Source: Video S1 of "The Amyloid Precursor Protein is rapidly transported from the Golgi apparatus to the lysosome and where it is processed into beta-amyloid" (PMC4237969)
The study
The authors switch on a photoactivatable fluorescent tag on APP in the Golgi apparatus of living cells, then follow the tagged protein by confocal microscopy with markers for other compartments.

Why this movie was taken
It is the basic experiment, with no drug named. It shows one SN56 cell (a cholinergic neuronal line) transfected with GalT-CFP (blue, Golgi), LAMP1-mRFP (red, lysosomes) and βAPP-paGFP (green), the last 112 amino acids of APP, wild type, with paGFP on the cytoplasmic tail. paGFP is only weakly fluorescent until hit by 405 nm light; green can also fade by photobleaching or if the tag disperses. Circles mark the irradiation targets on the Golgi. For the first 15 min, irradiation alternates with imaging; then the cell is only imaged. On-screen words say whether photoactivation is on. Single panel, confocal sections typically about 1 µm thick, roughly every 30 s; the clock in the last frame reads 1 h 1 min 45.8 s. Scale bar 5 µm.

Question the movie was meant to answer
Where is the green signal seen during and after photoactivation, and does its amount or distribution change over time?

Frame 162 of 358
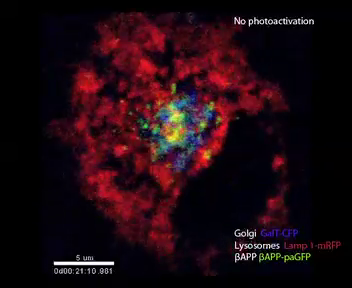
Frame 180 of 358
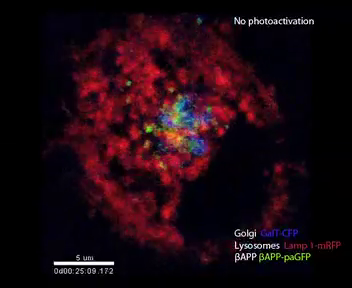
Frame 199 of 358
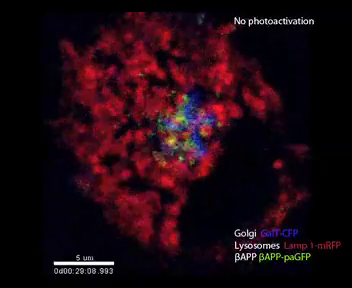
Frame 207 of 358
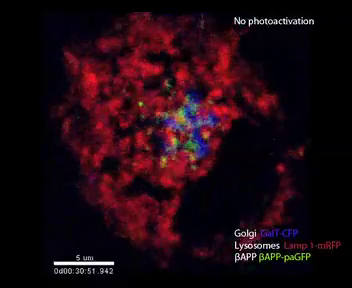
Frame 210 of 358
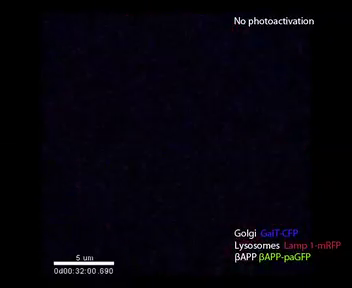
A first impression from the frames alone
The βAPP pool drains within a few micrometres of the Golgi without building up in peripheral lysosomes or at the cell surface. Seen: with irradiation off, βAPP-paGFP falls to about 15% of its end-of-pulse level by 44.6 min while GalT-CFP changes by only about a tenth. What remains lies on the ribbon, on LAMP1 membranes touching it and on nearby small bodies. Most peripheral lysosomes stay unmarked and no surface outline appears. Known: APP can be sorted directly from the Golgi to lysosomes and cut by secretases. Inference: a juxta-Golgi late endosome or lysosome subset may receive and clear βAPP before it reaches the wider lysosome population. Dilution below detection and bleaching remain alternatives.

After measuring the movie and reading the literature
Tagged APP fades beside the Golgi, mostly expectedly
In one untreated cell, amyloid precursor protein lit up in the Golgi fades over half an hour without visibly filling the distant cell or its surface, but camera light alone could cause about half of that fading and the paper already reports the loss.

In this one untreated cell, green βAPP really does fade in place. Corrected green near the Golgi falls to 19% of its end-of-pulse value by 44.6 min, and radii of 3-8 µm agree, while CFP is at 0.96. The mean radius stays near 2 µm, few distant LAMP1-bright pixels become green and no outline appears. A few small bodies do travel beyond 3 µm. The fall starts before the pulse label ends, near a step in red brightness, so the reference value is itself on a falling slope.

The tests that would settle the cause cannot be run here: an intensity bleaching control at the same dose, z-stacks, and a marker for a lysosome subset. The authors' fixed-EGFP curve leaves about 39% after the same interval (Fig. 4d), enough for roughly 57% of the logarithmic fall. Stable CFP is no control for GFP. Three of three comparison cells keep more green than the untreated one, but the chloroquine cell, at 0.33, also lies below the bleaching value, so conditions between cells differ enough to matter. With the paper's n=8 cells, some loss beyond bleaching is likely; perhaps half the pool remains after correction.

Is the label on nearby lysosomes? Near the Golgi, green matches LAMP1 better than shifted LAMP1 in 8 of 8 frames on average, and beyond the 95th percentile in 6 of 8. The match is weak, and red fills this cell. With γ-secretase inhibited, the match is strong and stays within 2 µm.

A special juxta-Golgi subset remains untested. Confinement is seen in 1 of 1 untreated cell and 1 of 2 wild-type inhibitor cells. With chloroquine, far LAMP1 bodies gain label, and Fig. S2 shows βAPP-CFP in bodies well away from the cell centre. These fit a general lysosomal route in which loss outruns spread, or traffic altered by drug. Swedish APP shows that the display can reveal diffuse label, yet dilution out of the thin section remains open.

The paper already reports this movie's loss, its rate, its bleaching control and its reasons for missing surface APP. Figs 7a and S3 show the same near-Golgi concentration without comment. Only a distance-resolved measure is missing, and six searches found none. I commit to the ordinary explanation at about 70%.

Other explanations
1. A juxta-Golgi late-endosome or lysosome subset receives and clears βAPP first (first reader): about 12%. For: confinement in 1 of 1 untreated cell and near-Golgi LAMP1 signal in 1 inhibitor cell. Against: far LAMP1 labelling with chloroquine in 1 cell, wide steady-state βAPP in Fig. S2, weak puncta-LAMP1 overlap, no Rab7 or acidity marker.

2. Bleaching alone: about 15%. For: 39% left in the EGFP curve; inhibitor curves do not differ from bleaching; chloroquine cell at 0.33. Against: 0.19 is below the curve and 3 of 3 comparison cells, and the paper's n=8.

3. Dilution to distant lysosomes, cytosol or surface: a contributor that cannot be excluded. Keeping all the bleach-corrected loss in-plane would raise the far area by about 2.8 grey levels; about 0.35 is seen. The section is about 1 µm thick and compression removes weak signal, so only in-plane spread is bounded. The authors give dilution and thin sections as reasons for poor surface visibility.

4. Focus, gain or shape change: red steps up near 13 min as green begins to fall, so it may contribute to the late-pulse drop. CFP is stable to 45 min but falls afterwards.

5. Optical blur producing the near-Golgi yellow: reduced but not removed; the shift test passes at the 95th percentile in 6 of 8 frames.

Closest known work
Nearest: PMC4237969 (source, opened): same movie, same loss, clearance explanation, bleaching control and surface caveats. What is left as new is only the distance measurement in single cells.

PMC5077117 (opened by keyword passages): same construct, cells and Golgi photoactivation, with a chase video; concerns tyrosine motifs and phosphorylation. No distance analysis in the passages read.

PMC9352552 (opened by passages): AP-1-dependent export of APP/C99 from Golgi to endosomes and lysosomal clearance; the APP tail did not bind μ3 of AP-3 in yeast two-hybrid. Export then clearance, another adaptor, no spatial lysosome subset.

PMC12864862 (abstract only): perinuclear lysosomes are more acidic and less mobile; not APP.

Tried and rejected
Per-frame Golgi mask sum: mask area jumped (300-3000 px); replaced with a fixed 5 µm circle and checked at six radii.

Edge-band surface measure failed (NaN); the surface claim rests on inspection and the far-area mean.

Whole-frame totals in S6 went negative from the bleed-through offset; not used. S7 LAMP1 pixels at 7-14 µm rise to 44 but are probably the surface outline, not lysosomes.

S8 decay not used (output truncated). S9 windows at frames 113 and 118-130 fell to about 0.1, apparently blank or dropped green, so its fraction is rough.

The shift test failed the 95th percentile in 2 of 8 main frames (207, 228) and in 1 of 8 S7 frames (112, rank 0.62).

